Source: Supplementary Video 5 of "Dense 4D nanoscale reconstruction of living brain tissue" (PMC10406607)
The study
The authors develop a live-tissue imaging method that combines STED super-resolution microscopy of extracellularly labelled brain tissue with machine learning, and pair it with optical recordings of cell activity.

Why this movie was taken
It is the overview recording for the calcium imaging part. It shows a living organotypic hippocampal slice culture from a Prox1-cre::Ai95 mouse, in which dentate gyrus granule cells express the calcium indicator GCaMP6f (brighter when calcium rises; shown in green in the related figures). The fluid between cells is labelled with the dye Atto 643, shown in inverted grey: extracellular space dark, unlabelled cell interiors light. One confocal plane in the dentate gyrus region, single panel, 70 × 70 µm, acquired at 1.25 frames per second; the printed clock runs from 0 to 174 s. Gabazine, a blocker of inhibitory GABA-A receptors, was added by hand, which can move the slice mechanically; the time of addition is not stated. This is ordinary confocal imaging, not super-resolution.

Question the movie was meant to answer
Does the GCaMP signal change during the recording with gabazine, and if so, where and when?

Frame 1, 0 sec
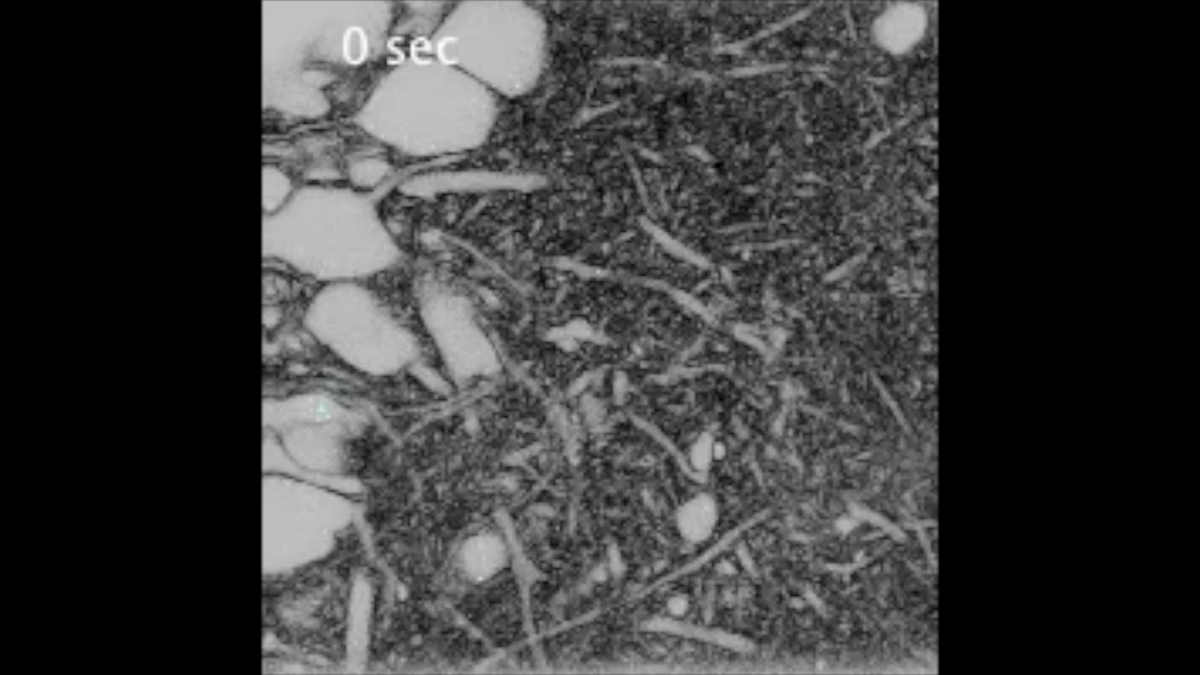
The granule cells of this cultured dentate gyrus are mostly silent at the start: GCaMP6f is barely detectable, apart from a small speckle in one cell body that is too confined to count as a whole-cell calcium rise. Atto 643 fills the fluid between cells, so every cell shows as an unlabelled shape whether or not it expresses the indicator. Large, closely packed cell bodies, probably mostly granule cells, form the edge of the cell layer. Some send tapering processes into a dense neuropil of dendrites, axons, fine glial processes and synapses, probably the molecular layer, although this plane alone does not exclude the hilus. The smooth cell outlines and the dye's exclusion from their interiors indicate intact membranes.

In other work, granule cells fire sparsely because they rest at negative potentials and interneurons restrain them through GABA-A receptors. Gabazine removes that restraint, so excitatory input can drive more spiking. Spikes open voltage-gated calcium channels, and the calcium that enters binds GCaMP6f and brightens it. The experiment asks whether, where and when this happens. At 0.8 s per frame, bursts should register, but single spikes could be missed. This frame serves as a low-calcium reference, though it cannot show whether gabazine is already present.

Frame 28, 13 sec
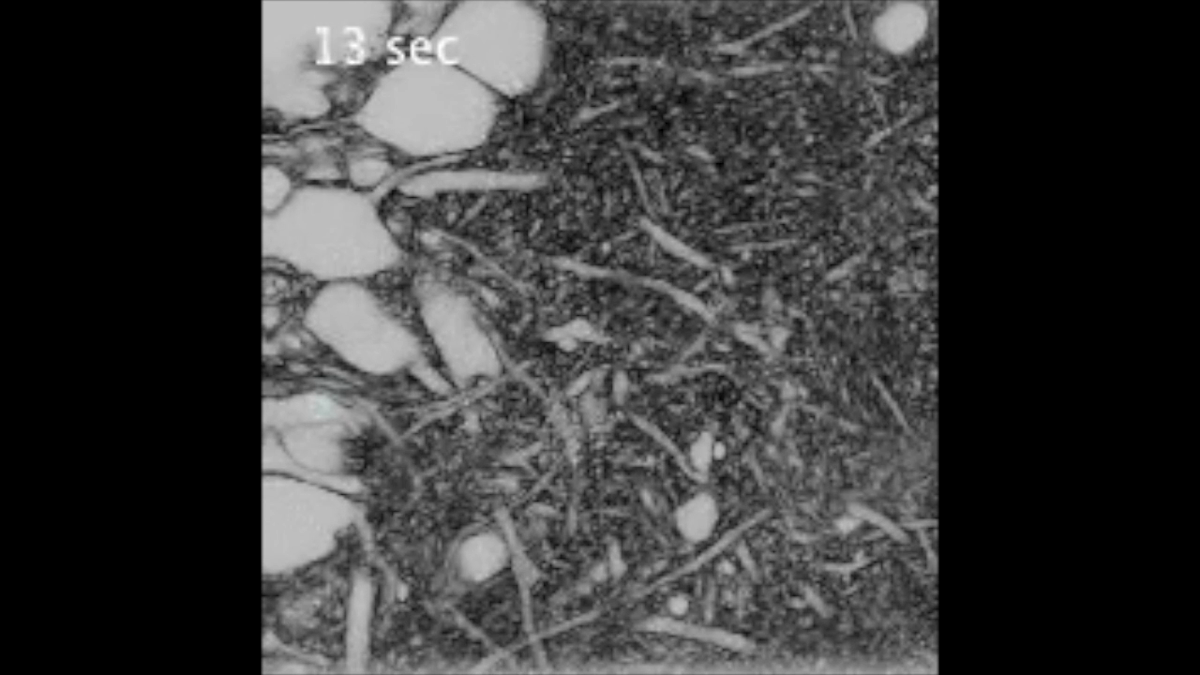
The granule cells stay quiet for these 13 seconds: GCaMP6f rises in no cell body or process, so no burst large enough to register reached the indicator in this plane. The small speckle seen at the start weakens within the first second and never spreads through its cell; the faint tint left at the spot hardly changes afterwards. Video compression can hold such a tint, so its persistence says little about calcium. Autofluorescent lysosomal material or a local pocket of indicator would fit a spot this confined, though a brief local calcium rise at the start is not excluded.

The cell bodies and neuropil processes keep their outlines and positions, with no swelling or visible slice displacement. Either gabazine has not yet reached these cells, or releasing inhibition has not yet recruited them; the silence alone cannot tell which.

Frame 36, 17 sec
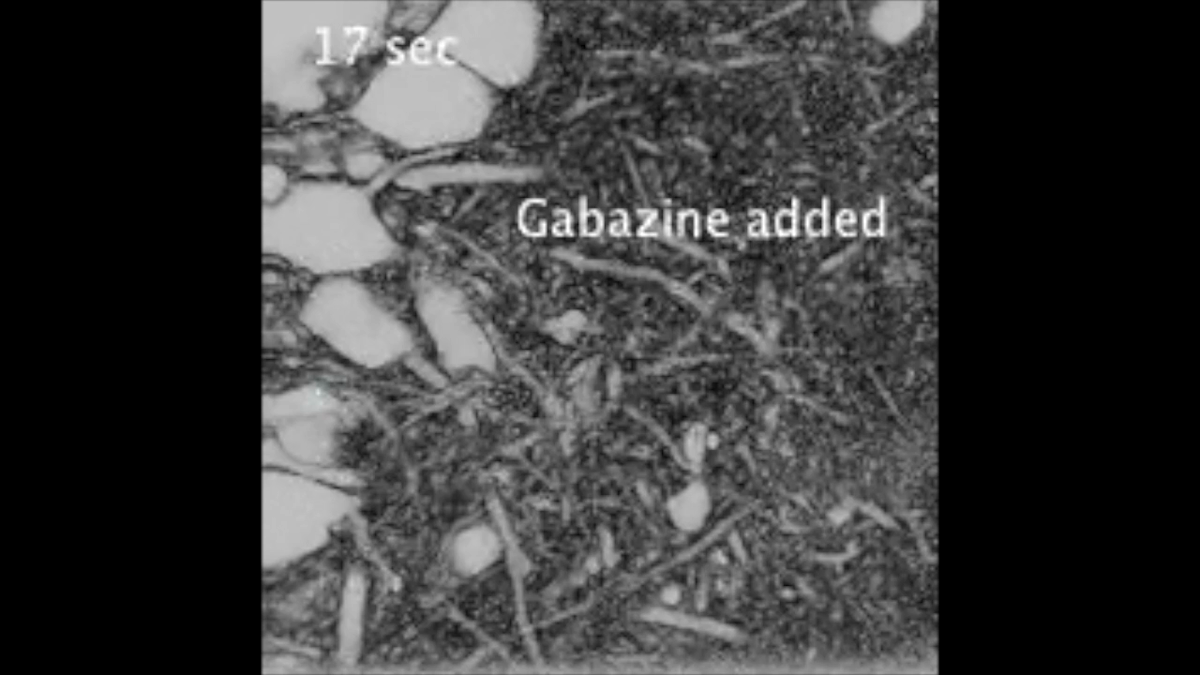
The granule cells remain silent as gabazine goes on. The on-screen label appears at 14 s, so the earlier quiet was the pre-drug baseline, with inhibition presumably intact. GCaMP6f rises in no cell body or process by 17 s, and the faint speckle persists in the same cell. Three seconds is short: gabazine must mix into the bath, diffuse through the tissue's narrow extracellular spaces and occupy GABA-A receptors. Even then, unblocked granule cells still need excitatory input to fire.

The tissue itself is jolted at about 16 s, probably by the manual addition. Two cell bodies briefly seem to lose their tapering processes, which are back by 17 s. Retraction and regrowth in a second is implausible; the slice most likely moved through the focal plane mid-scan. Cell bodies and neuropil end up shifted together by under a micrometre, and some processes are cut at a slightly different level. The cells keep smooth, dye-free interiors, so the jolt caused no visible membrane rupture or swelling.

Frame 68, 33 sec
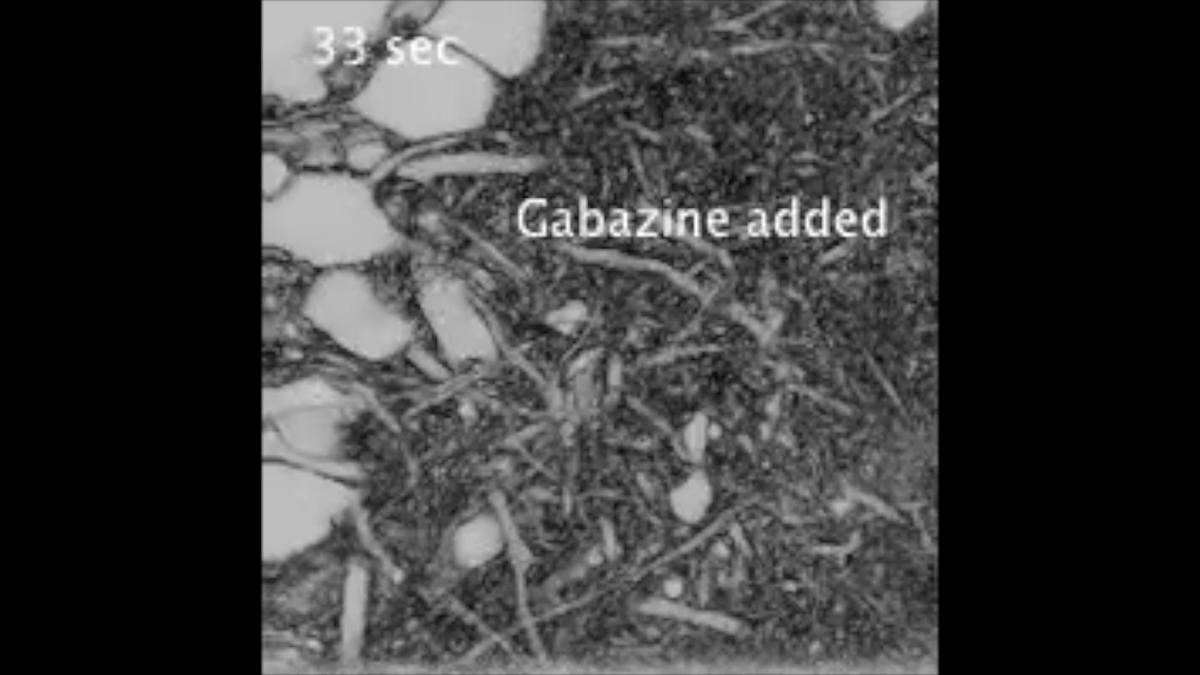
The granule cells stay silent 19 seconds after gabazine was added: GCaMP6f rises in no cell body or process. The drug may still be diffusing through the slice, or inhibition may already be weakened without enough excitatory input to bring these cells to threshold. This plane cannot distinguish the two, and single spikes could pass unseen.

The tissue keeps creeping after the jolt. Cell bodies and neuropil drift together, fast at first and then ever more slowly, by about 0.6 µm between 17 and 27 s and less than 0.1 µm over the next three seconds. Over the same time one cell body gradually gains a notch at the edge facing its neighbour, while nearby neurites change apparent length. Active remodelling or swelling would not move everything together, so a slice relaxing after the manual addition, and cut at a slightly different depth, is more likely. The tint of the speckle drops out between 29 and 30 s, when the compressed picture is renewed, although the tissue barely moves then; its loss is evidence neither for falling calcium nor for a structure leaving the plane. Cell interiors remain dye-free, so membranes are still intact.

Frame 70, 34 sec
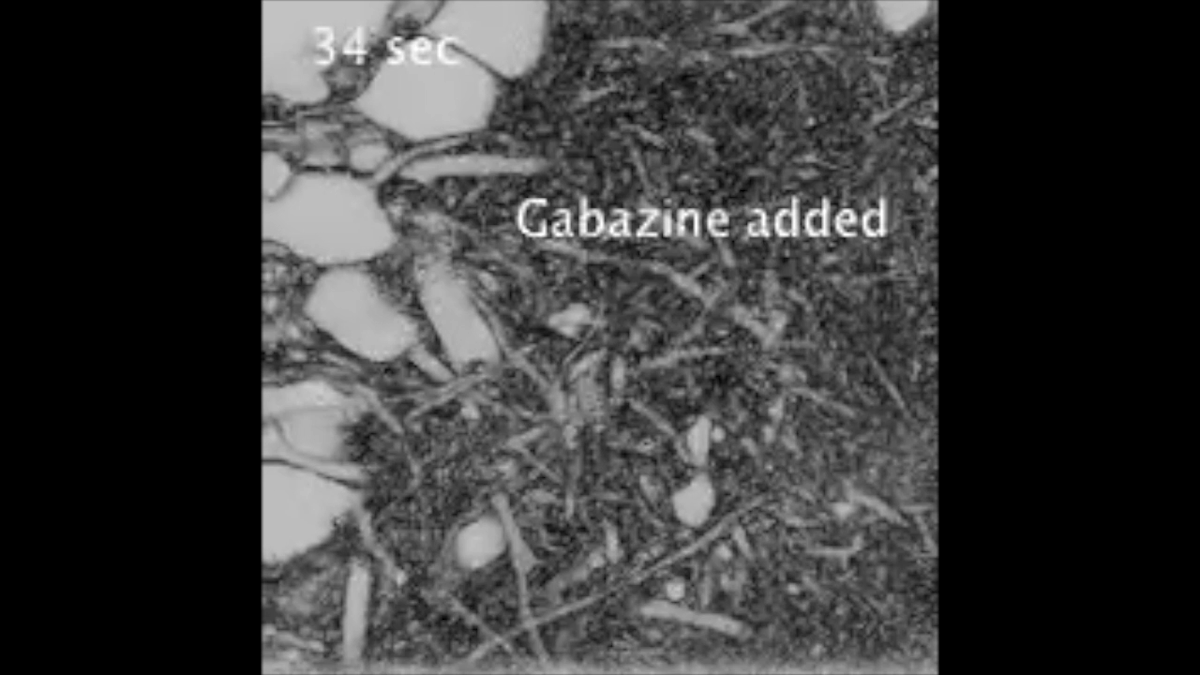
The granule cells remain silent 20 seconds after gabazine was added: GCaMP6f rises in no cell body or neurite, so if inhibition is already weakening here, it has not yet produced a burst large enough to register.

The tissue instead jumps again, in a single step between one scan and the next. A long neurite in the neuropil thins and breaks into fainter segments, one cell body loses the pointed start of its process, and the notched cell beside it fills out toward its neighbour. Gains and losses at once, with a shift of a few tenths of a micrometre across much of the neuropil, fit a slice moving slightly in depth better than dendrites retracting or cells swelling. The partial filling of the notch supports the earlier view that it was a matter of depth, not a real indentation. Atto 643 is still excluded from the cell bodies, whose membranes therefore appear intact.

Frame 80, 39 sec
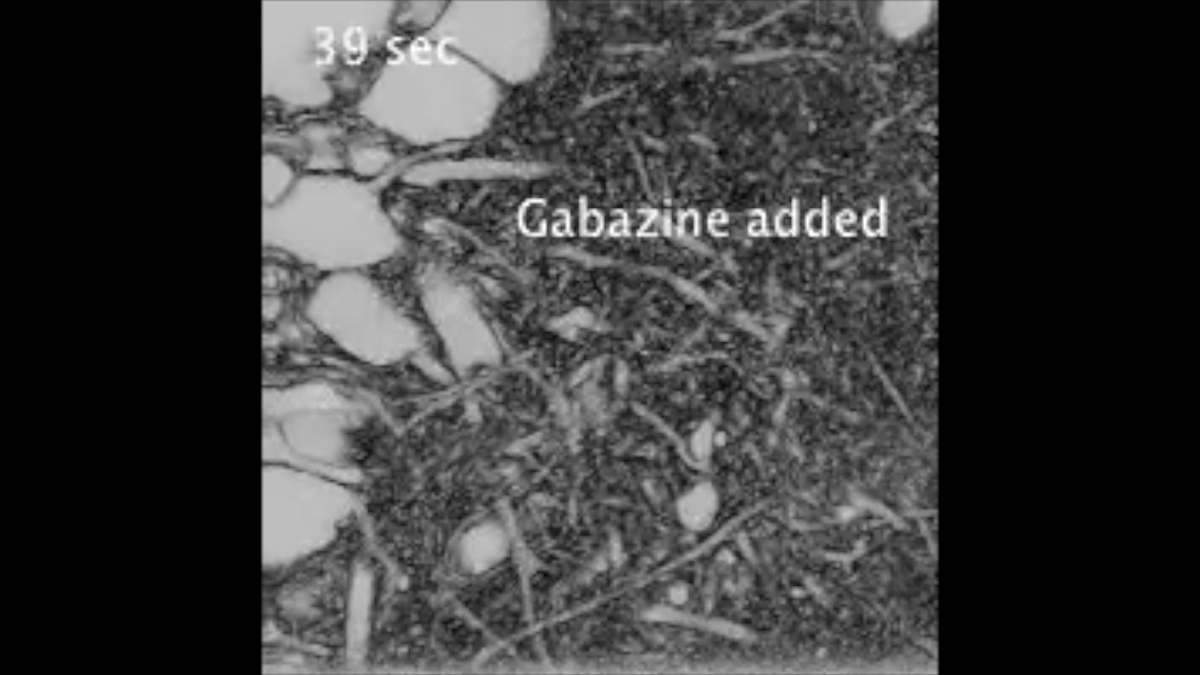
The granule cells stay silent 25 seconds after gabazine was added, with no GCaMP6f rise in any cell body or neurite. In other work, disinhibited hippocampal circuits often fire in synchronised bursts once excitation recruits enough cells. Nothing of that kind registers in this plane yet, and drug access or too little excitatory drive could each explain the delay.

The tissue is still settling. By 35 s the long neurite that had looked broken is largely continuous again, too fast for regrowth, which supports the view that it had slipped partly out of the focal plane. Smaller depth changes follow: another thin neurite can now be followed further, and a rounded profile in the neuropil looks smaller, with a thin process, possibly glial, along its edge. Cell bodies and neuropil also shift together by about half a micrometre, as a moving slice would. The somata neither swell nor take up Atto 643, so their membranes appear intact.

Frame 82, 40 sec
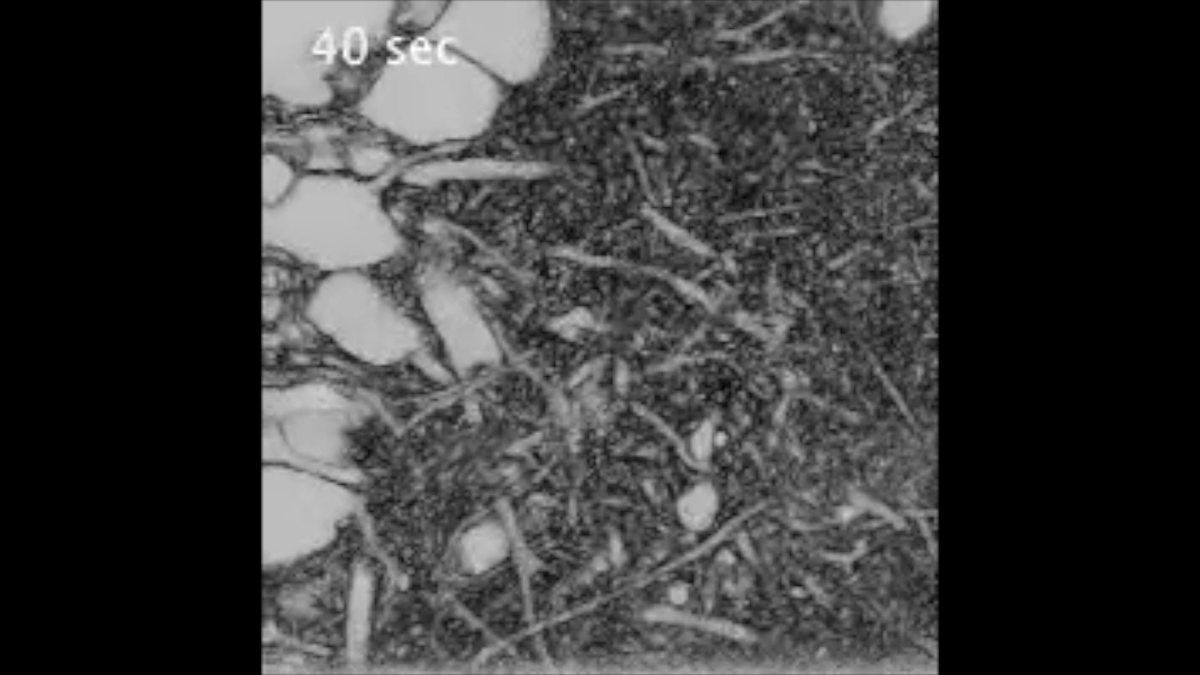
The granule cells remain silent about 26 seconds after the gabazine label first appeared, with no GCaMP6f rise in any cell body or neurite. One more second of quiet adds little: weakened inhibition may still lack the excitatory input needed to bring these cells to threshold, or too little drug may have reached them.

The tissue is momentarily steady, as somata and neurites keep their positions and outlines, and the dye stays out of the cell bodies. The thick neurite and the thin parallel processes that now show in the neuropil did not grow or brighten; the on-screen gabazine label had covered them and has just been removed. Nothing indicates that the drug was washed out, so its action on GABA-A receptors probably continues or is still building. This stretch of neuropil can now be checked for calcium signals too.

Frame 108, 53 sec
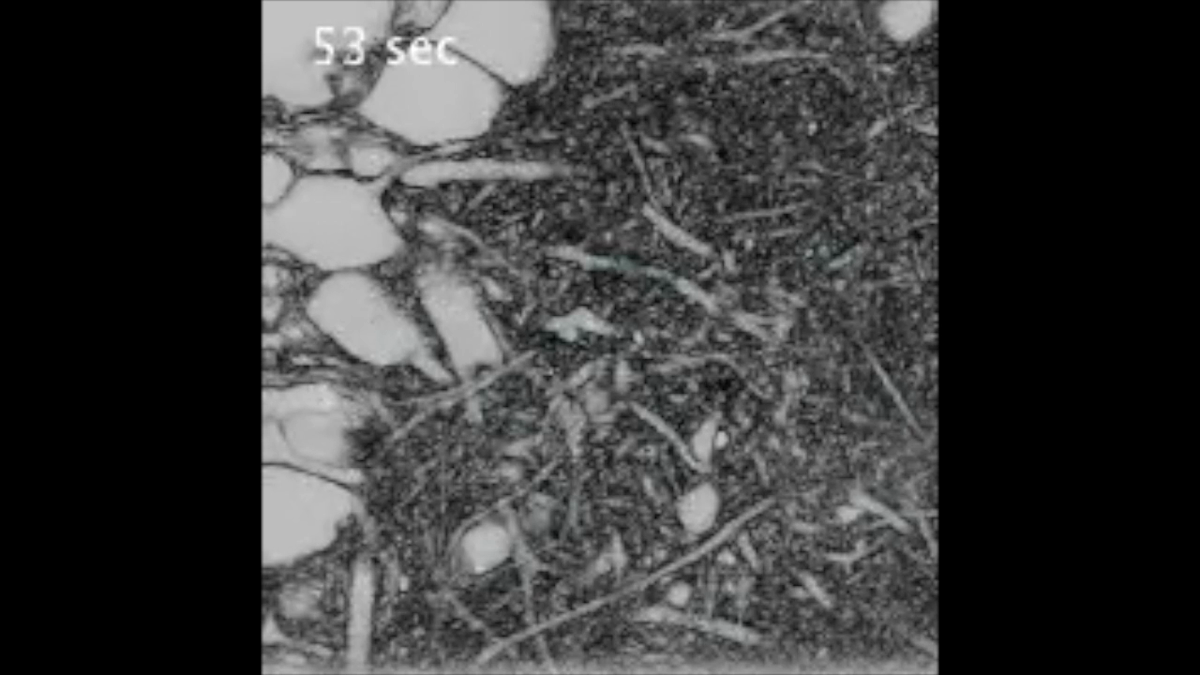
Calcium now appears to be rising in some granule cell neurites, the first candidate response, about 39 s after the gabazine label appeared. GCaMP6f, absent at 51 s, is faint at 53 s along part of the long neurite crossing the neuropil, in the lobed profile beside it and in a short process farther from the cell layer. These structures were already in the plane without signal, so the slow depth drift that reshapes other neurites does not easily explain it.

The near-simultaneous onset suggests branches of one cell or several cells sharing excitatory drive, probably because blocked GABA-A receptors no longer restrain them. Backpropagating spikes or NMDA-receptor input could each admit calcium if these are dendrites; mossy fibre axons are not excluded. The large somata remain dark, so the active branches may belong to cells outside this plane, and some somata may lack the indicator. With one faint frame, a gabazine-driven burst remains probable rather than proven.

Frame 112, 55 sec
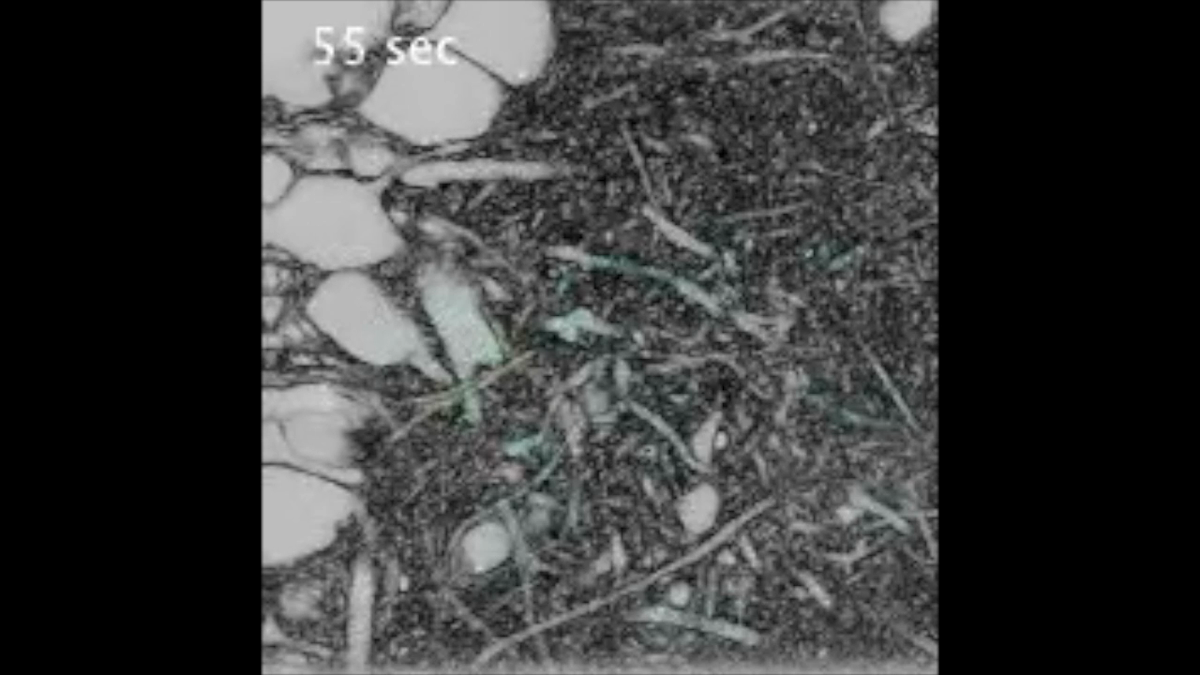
Several granule cell processes and one granule cell body now fire together, confirming the faint signal at 53 s as a real calcium transient. At 54 s GCaMP6f rises strongly in an elongated soma at the edge of the cell layer and the process leaving it, while the already active neurites brighten and others join them across the neuropil. None of these structures moves, so depth drift cannot explain the rise.

The neurites lit up a scan before the soma. The soma lies at about the same scan level as the lobed profile, and much of it is scanned after the long neurite, so scan order does not explain its darkness at 53 s. Synaptic input to dendrites may have preceded spiking, or thin processes may have filled with calcium faster; the two need not belong to one cell. By 55 s the soma and the neurites have all lost most of their brightness within one scan, which fits a brief burst followed by calcium extrusion and buffering; the tint still marking several neurites can be held by compression. Such widespread synchrony suggests shared excitation no longer checked by GABA-A receptors, although one burst does not prove gabazine caused it. Neighbouring somata stay largely dark, either silent or without indicator.

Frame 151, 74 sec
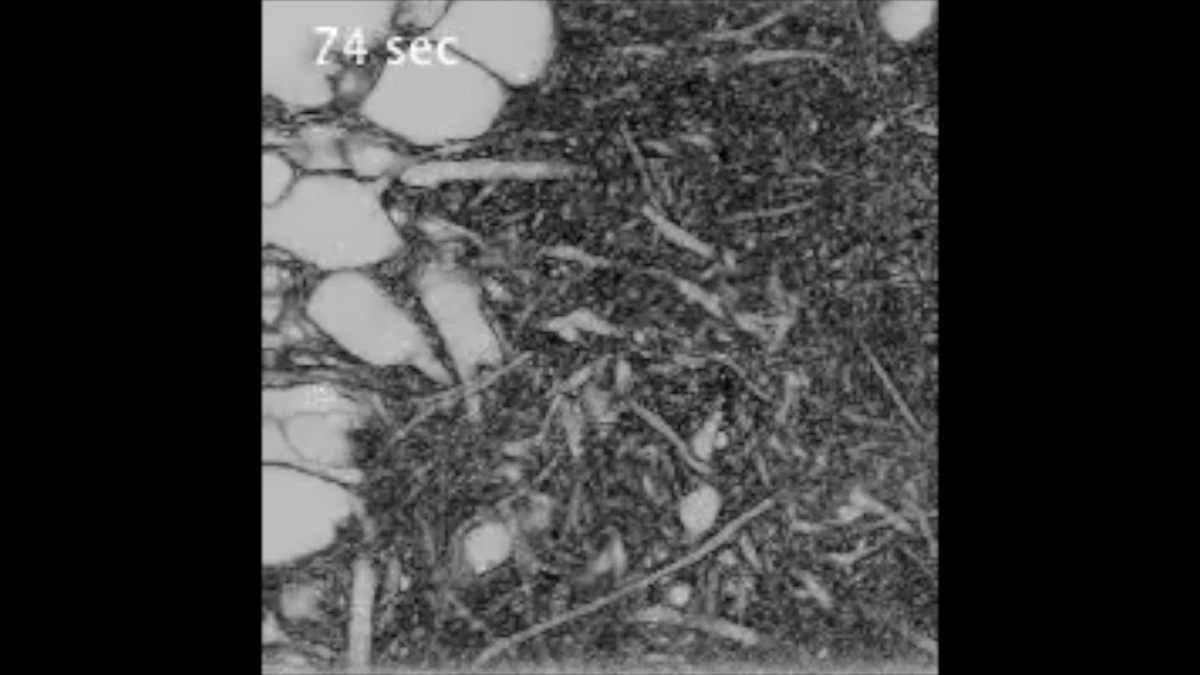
The granule cells have ended their shared burst and returned to low calcium. The elongated soma and the lit neurites are back near their pre-burst brightness by about 56 s, two seconds after the peak, and GCaMP6f rises nowhere through 74 s. A faint tint stays almost unchanged until 59 s and drops out of every structure at once at 60 s; brightness does not follow it, so it is compression and not slowly falling calcium. The lit structures remain in the plane, so loss of focus cannot explain a field-wide fall. Pumps and exchangers probably cleared the calcium quickly once firing stopped.

Gabazine is presumably still present, so the silence of about 18 s suggests that disinhibition alone does not keep these cells firing. In cortical cultures with GABA-A receptors blocked, series of bursts are separated by silent intervals of tens of seconds, attributed to synaptic depression and slower cellular adaptation (PMC3795681); the same is a plausible guess here. The full recovery and smooth, dye-free somata argue against calcium overload from injury. A second burst would strengthen the link to gabazine.

